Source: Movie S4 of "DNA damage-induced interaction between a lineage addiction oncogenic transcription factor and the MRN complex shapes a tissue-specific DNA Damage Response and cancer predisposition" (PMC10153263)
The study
The authors use human melanoma and other cultured cell lines to test whether MITF, a transcription factor of the melanocyte lineage, has a role in the response to DNA damage, using laser microirradiation (LMI), DNA repair assays and interaction assays.

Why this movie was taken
It is part of a set testing how inhibitors of DNA damage response enzymes affect MITF after damage. Live 501mel human melanoma cells stably express GFP-tagged wild-type MITF (green). Cells were pre-sensitised with Hoechst 33342, and a 750 nm near-infrared laser was used to damage a defined line in the nucleus; the line is not marked in the frames seen. Left panel: DMSO (control). Right panel: NU7441, a DNA-PK inhibitor (1 µM, 24 h before irradiation). Confocal imaging; the printed clock, read as min:s relative to LMI, runs from -00:15 to 01:00, about 5 s per frame if the 16 frames are evenly spaced. Scale not given.

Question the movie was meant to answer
Does the distribution or intensity of GFP-MITF in the nucleus change after laser damage, when and where, and does this differ between DMSO and NU7441?

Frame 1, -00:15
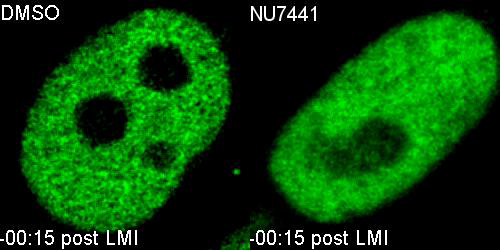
Two undamaged melanoma nuclei are holding GFP-MITF in its resting distribution, 15 s before the laser fires. MITF is a basic helix-loop-helix leucine zipper factor that binds E-box and M-box DNA as a dimer to drive melanocyte-lineage genes. In single-molecule work in 501mel cells, a little under half of MITF was immobile on chromatin, much of it for tens of seconds or longer, while the rest diffused (PMC10539308). The diffusing part is the pool that could reach new sites within seconds.

Here MITF fills the nucleoplasm, with little signal in the surrounding cytoplasm. It is largely excluded from what are almost certainly nucleoli: three in the DMSO nucleus, and one bilobed or two adjoining in the NU7441 nucleus. The latter retain more apparent signal, and the nucleoplasm looks smoother, but focal plane, expression level or noise could explain this as easily as the drug. Neither nucleus shows a line of enrichment or depletion.

The laser will excite Hoechst bound to DNA, creating strand breaks along a line. At double-strand breaks, Ku normally loads DNA-PKcs, whose kinase activity supports end joining; NU7441 blocks that activity. MITF purified from 501mel cells brought down Ku70, Ku80 and DNA-PKcs (PMC4407272), so a link is plausible. The experiment asks whether MITF gathers at, leaves or ignores damaged chromatin, and whether that needs DNA-PK signalling. This frame is the baseline for each cell's own later change.

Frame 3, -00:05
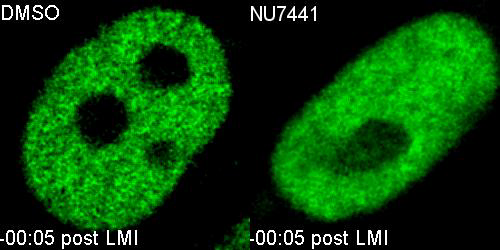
Both nuclei are keeping GFP-MITF in a steady state up to 5 s before damage. The factor still fills the nucleoplasm and stays largely out of the nucleoli, with no line of gain or loss in either cell and no obvious overall dimming. The Hoechst-loaded cells therefore tolerate the imaging scans without visibly redistributing MITF or losing much GFP to bleaching, at least over these 10 s.

The fine grain within the nucleoplasm reshuffles from scan to scan, so it cannot be read as fixed MITF-bound sites; detector noise probably dominates, on top of a mobile pool. In the NU7441 nucleus, the fainter nucleolar lobe has become harder to distinguish while the other stays clear. A slight shift of the nucleus relative to the focal plane probably explains this better than MITF entering the nucleolus. Later changes must exceed this flicker and drift to count as a damage response.

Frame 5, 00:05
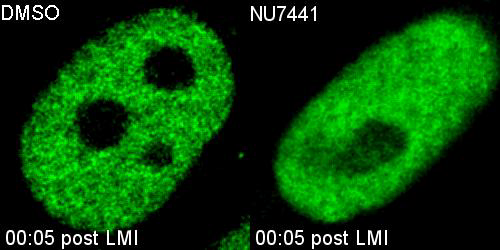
In the control cell, GFP-MITF may already be starting to collect in two places 5 s after the laser hit. One is the nucleoplasm between the two large nucleoli; the other lies on the opposite side of the central nucleolus, along the edge of the smallest one. Each is about 8-9% brighter than the rest of the nucleoplasm relative to before damage, against about 5% scan-to-scan variation, so this scan alone is only suggestive and the grain hides it from the eye. Neither region stood out at 00:00. Strand breaks have presumably formed, but nothing here marks them. If real, the speed would fit diffusing MITF being caught at damaged chromatin, or at early repair proteins there, without time for new synthesis.

Under NU7441, MITF shows no comparable straight zone of gain or loss. The fainter nucleolar lobe is filling in slightly while the nuclear outline narrows a little, which fits a small focal change better than MITF entering the nucleolus. The DMSO nucleus has also shifted slightly. With the control gain so close to noise, the comparison says little yet about DNA-PK.

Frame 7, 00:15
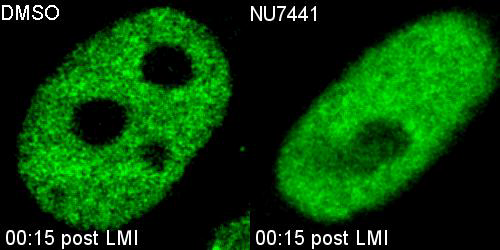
The control nucleus is now gathering MITF into two straight, parallel bands, which is what recruitment to laser-damaged chromatin should look like. The stronger crosses the nucleoplasm beside the central nucleolus, along the edge of the smallest one, and by 15 s is about 26% denser than the rest of the nucleoplasm relative to before damage. The weaker, about 14% denser, runs between the two large nucleoli. Grain makes both faint in any one scan, but they have risen together since 5 s in fixed positions, about 1.4 nucleolar diameters apart, which drift or random flicker would not produce. Two irradiated lines probably explain the pair, although the tracks are unmarked.

The nucleoplasm away from the bands has dimmed by about 8%. Some of that MITF has probably moved into the bands from the diffusing pool, where damaged DNA or repair proteins would hold it; bleaching may contribute. A faint dark patch near the lower end of the nucleus lies outside the bands.

Under NU7441, MITF forms no matching straight band. That difference is consistent with DNA-PK activity helping MITF to accumulate, but one nucleus cannot establish it.

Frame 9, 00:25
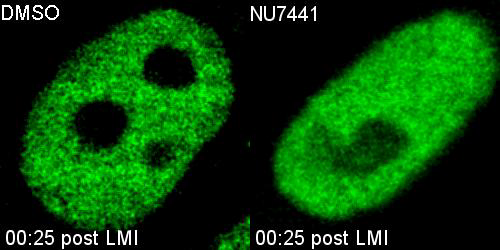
MITF is holding its two bands in the control nucleus at 25 s. The one along the edge of the smallest nucleolus is about 22-30% denser than the remaining nucleoplasm relative to before damage, and the one between the two large nucleoli has grown to about 17%. Both extend across much of the nucleus, interrupted where nucleoli exclude MITF, and stay put while the grain around them changes. This supports net retention at damaged chromatin. Direct binding to altered DNA, tethering by repair proteins, or better access to loosened chromatin could each do this, and the movie cannot separate them. In other cells, the DNA-binding factor CTCF also reaches laser damage within 30 s, through poly(ADP-ribose) (PMC5337984).

Under NU7441, MITF still forms no line of gain or loss. The fainter nucleolar lobe has become distinct again beside the clearer one, which fits a small change in focal plane better than MITF leaving the nucleolus within seconds.

MITF stays nuclear in both cells, with average nucleoplasmic signal almost unchanged, so the bands reflect redistribution within the nucleus rather than export or rapid degradation.

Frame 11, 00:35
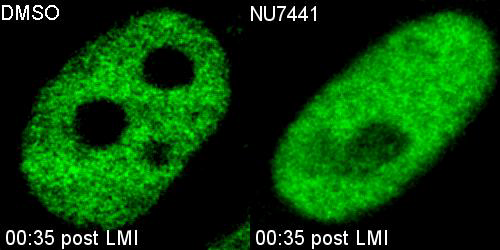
MITF enrichment in the control nucleus has grown to near its full contrast by 30-35 s. The band along the smallest nucleolus is about a third denser than the rest of the nucleoplasm relative to before damage, and the band between the two large nucleoli about 20-30% denser. Patches within them still brighten and fade between scans, so the response is weak against detector grain, but the bands persist in place. Damaged chromatin therefore keeps a modest excess of MITF rather than an intense focus. That could mean few binding sites, or rapid exchange with the mobile pool.

MITF outside the bands is now roughly 10-15% dimmer than before damage. Transfer into the bands would contribute, but average nuclear signal has also fallen by about 6-8%, so bleaching or a focal change must add to it.

Under NU7441, MITF stays evenly spread along any straight path, with little change in overall signal. The fainter nucleolar lobe has blurred into the nucleoplasm while its neighbour stays clear, as expected from small focal shifts. A faint dim patch near the far end is irregular and not a track. The two cells now behave differently, as expected if DNA-PK activity supports MITF accumulation.

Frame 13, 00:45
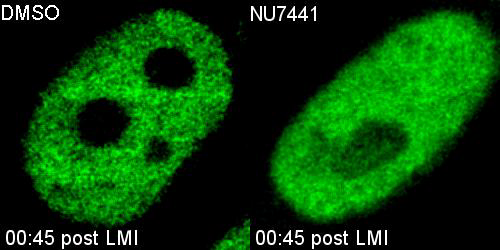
MITF remains concentrated in the same two bands of the control nucleus at 45 s, each now about 30% denser than the rest of the nucleoplasm relative to before damage. The band between the two large nucleoli has caught up with the one beside the smallest nucleolus. The similar contrast across the last few scans suggests that MITF arrival and release at damaged chromatin are coming into balance. The brightest grains still move, so they do not mark single binding sites.

A dim streak near the lower end lies outside the bands. It probably reflects uneven chromatin or a small nucleolus in the optical section rather than MITF loss from damage. The central nucleolus looks angular at 40 s and rounder again at 45 s as the nucleus shifts, which movement during the scan probably explains better than nucleolar remodelling.

Under NU7441, MITF remains broadly nucleoplasmic with no band. The clearer nucleolar lobe looks broader while its neighbour shrinks to a small dim spot, again probably from a changing optical section. The difference from the control persists, although nothing shows where, or how strongly, this nucleus was damaged.

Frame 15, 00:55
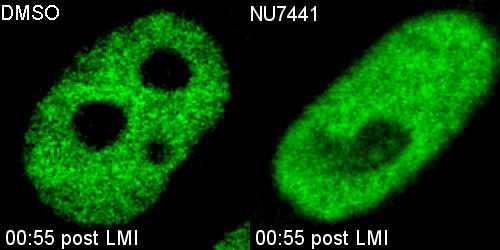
The control cell is retaining its MITF bands at 55 s, and the one between the two large nucleoli is now visible even in a single scan. Both bands are about 26-29% denser than the rest of the nucleoplasm relative to before damage at 50 and 55 s, close to their level since about 30 s. MITF is therefore held at the presumed damage tracks rather than passing through briefly as a population, although individual molecules may still exchange. In absolute terms, the band along the smallest nucleolus is dimmer than at 35 s. Its contrast is maintained partly because the surrounding nucleoplasm has dimmed as well. Bleaching or focal drift may thus be hiding some of the accumulation. The dim streak near the lower end is less distinct, as expected from a changing optical section.

Under NU7441, MITF stays broadly nucleoplasmic with no matching band. The fainter nucleolar lobe has reappeared joined to the clearer one, which fits continued focal change. This nucleus has a smooth texture in which a band as strong as the control's should be easy to see, so its absence is meaningful for this cell, though not yet proof that DNA-PK is needed.

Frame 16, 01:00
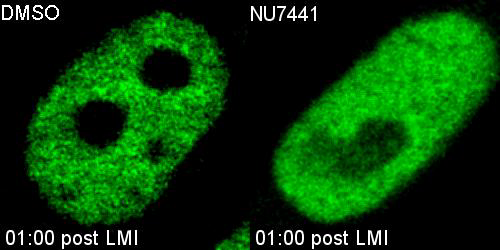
The control nucleus ends the first minute with MITF still enriched in two parallel bands, one between the two large nucleoli and one along the edge of the smallest. Each is about 25% denser than the rest of the nucleoplasm relative to before damage. The bands have neither sharpened into a thin line nor disappeared, so damaged chromatin appears to hold a modest, sustained excess of MITF. By now much of the contrast comes from dimming elsewhere: off-band nucleoplasm has lost about 17% and average nuclear signal about 13%. Redistribution alone cannot lower the average, so bleaching, focal drift or some MITF loss also contributes. The nuclear outline and the smallest nucleolus are smaller in section than at the start, which favours a focal or shape change. Small dim patches near the lower end are irregular and do not follow the bands.

Under NU7441, MITF has formed no band, and average signal is almost unchanged. The joined nucleolar lobes also look much as they did 5 s earlier.

MITF therefore shows rapid, weak recruitment in the control and none detectable with DNA-PK inhibited. This supports a role for DNA-PK activity, but with one nucleus per condition and unmarked tracks it remains provisional.

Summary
GFP-MITF is a DNA-binding melanocyte-lineage factor. In both 501mel nuclei it fills the nucleoplasm and is largely kept out of nucleoli. Laser-excited Hoechst should break DNA along a line; at double-strand breaks, Ku normally loads DNA-PKcs, whose kinase activity NU7441 blocks. No marker confirms the breaks here.

Before damage, MITF was steady apart from scan-to-scan grain. In the DMSO cell it then gathered into two straight, parallel bands: one between the two large nucleoli, the other along the edge of the smallest. The first hint came at 00:05 (8-9%, close to noise). By 00:15 the bands were about 14% and 26% denser than the rest of the nucleoplasm relative to before damage, and from about 00:30 to 01:00 they stayed about 20-35% denser. They are faint in single scans because of grain. Off-band nucleoplasm dimmed by about 17%, and average nuclear signal by about 13%, so bleaching or focal change accompanies any movement of MITF into the bands. The NU7441 cell formed no band and kept its average signal; its fainter nucleolar lobe came and went, probably with focus.

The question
Yes, MITF redistributes after damage in the control, within seconds, and the two cells differ. The DMSO bands are absent at 00:00, weak at 00:05-00:15 and sustained to 01:00. Their straightness, fixed position and simultaneous start after the laser argue for recruitment to damage, probably along two irradiated lines. Under NU7441, no straight band stands out above noise in any direction; one of the DMSO strength would have been clear, but one below about 10% could be missed. DNA-PK activity is therefore probably needed for normal MITF accumulation. A companion movie of the MITF S325E mutant shows the same contrast, bands in DMSO and none clear under NU7441. In another, an ATM or ATR inhibitor (KU55933 or VE-821) leaves paired bands of wild-type MITF, so inhibitor treatment in general does not abolish them. Limits remain: one nucleus per condition, the same DMSO nucleus reused in the companion wild-type movies, unmarked tracks and no proof that the NU7441 nucleus received equal damage.

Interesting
First, how DNA-PK could help MITF reach damage. MITF purified from 501mel cells associates with Ku70, Ku80 and DNA-PKcs (PMC4407272), so it might be tethered there, or respond to DNA-PK signalling (low confidence; no partner is imaged). Chromatin opening or poly(ADP-ribose), which brings CTCF to laser damage (PMC5337984), are alternatives. Co-imaging tagged Ku80 and MITF, with a kinase-dead DNA-PKcs, would separate tethering from signalling.

Second, the bands are modest and reach near-full contrast by about 30 s. In undamaged 501mel cells, a little under half of MITF is immobile, often for tens of seconds (PMC10539308), so only the diffusing part may be free to move quickly (plausible, untested here). FRAP on and off the track would show whether the bands bind MITF stably or exchange it.

Third, nucleoli under NU7441 contain more apparent MITF signal than the two large DMSO nucleoli, already at -00:15. Active DNA-PKcs occurs in undamaged nucleoli and is lost under NU7441 (PMC11194077), so a drug effect is conceivable, but out-of-focus nucleoplasm or higher expression is more likely (low confidence in a drug effect). Z-stacks of many expression-matched nuclei with a nucleolar marker would test this.

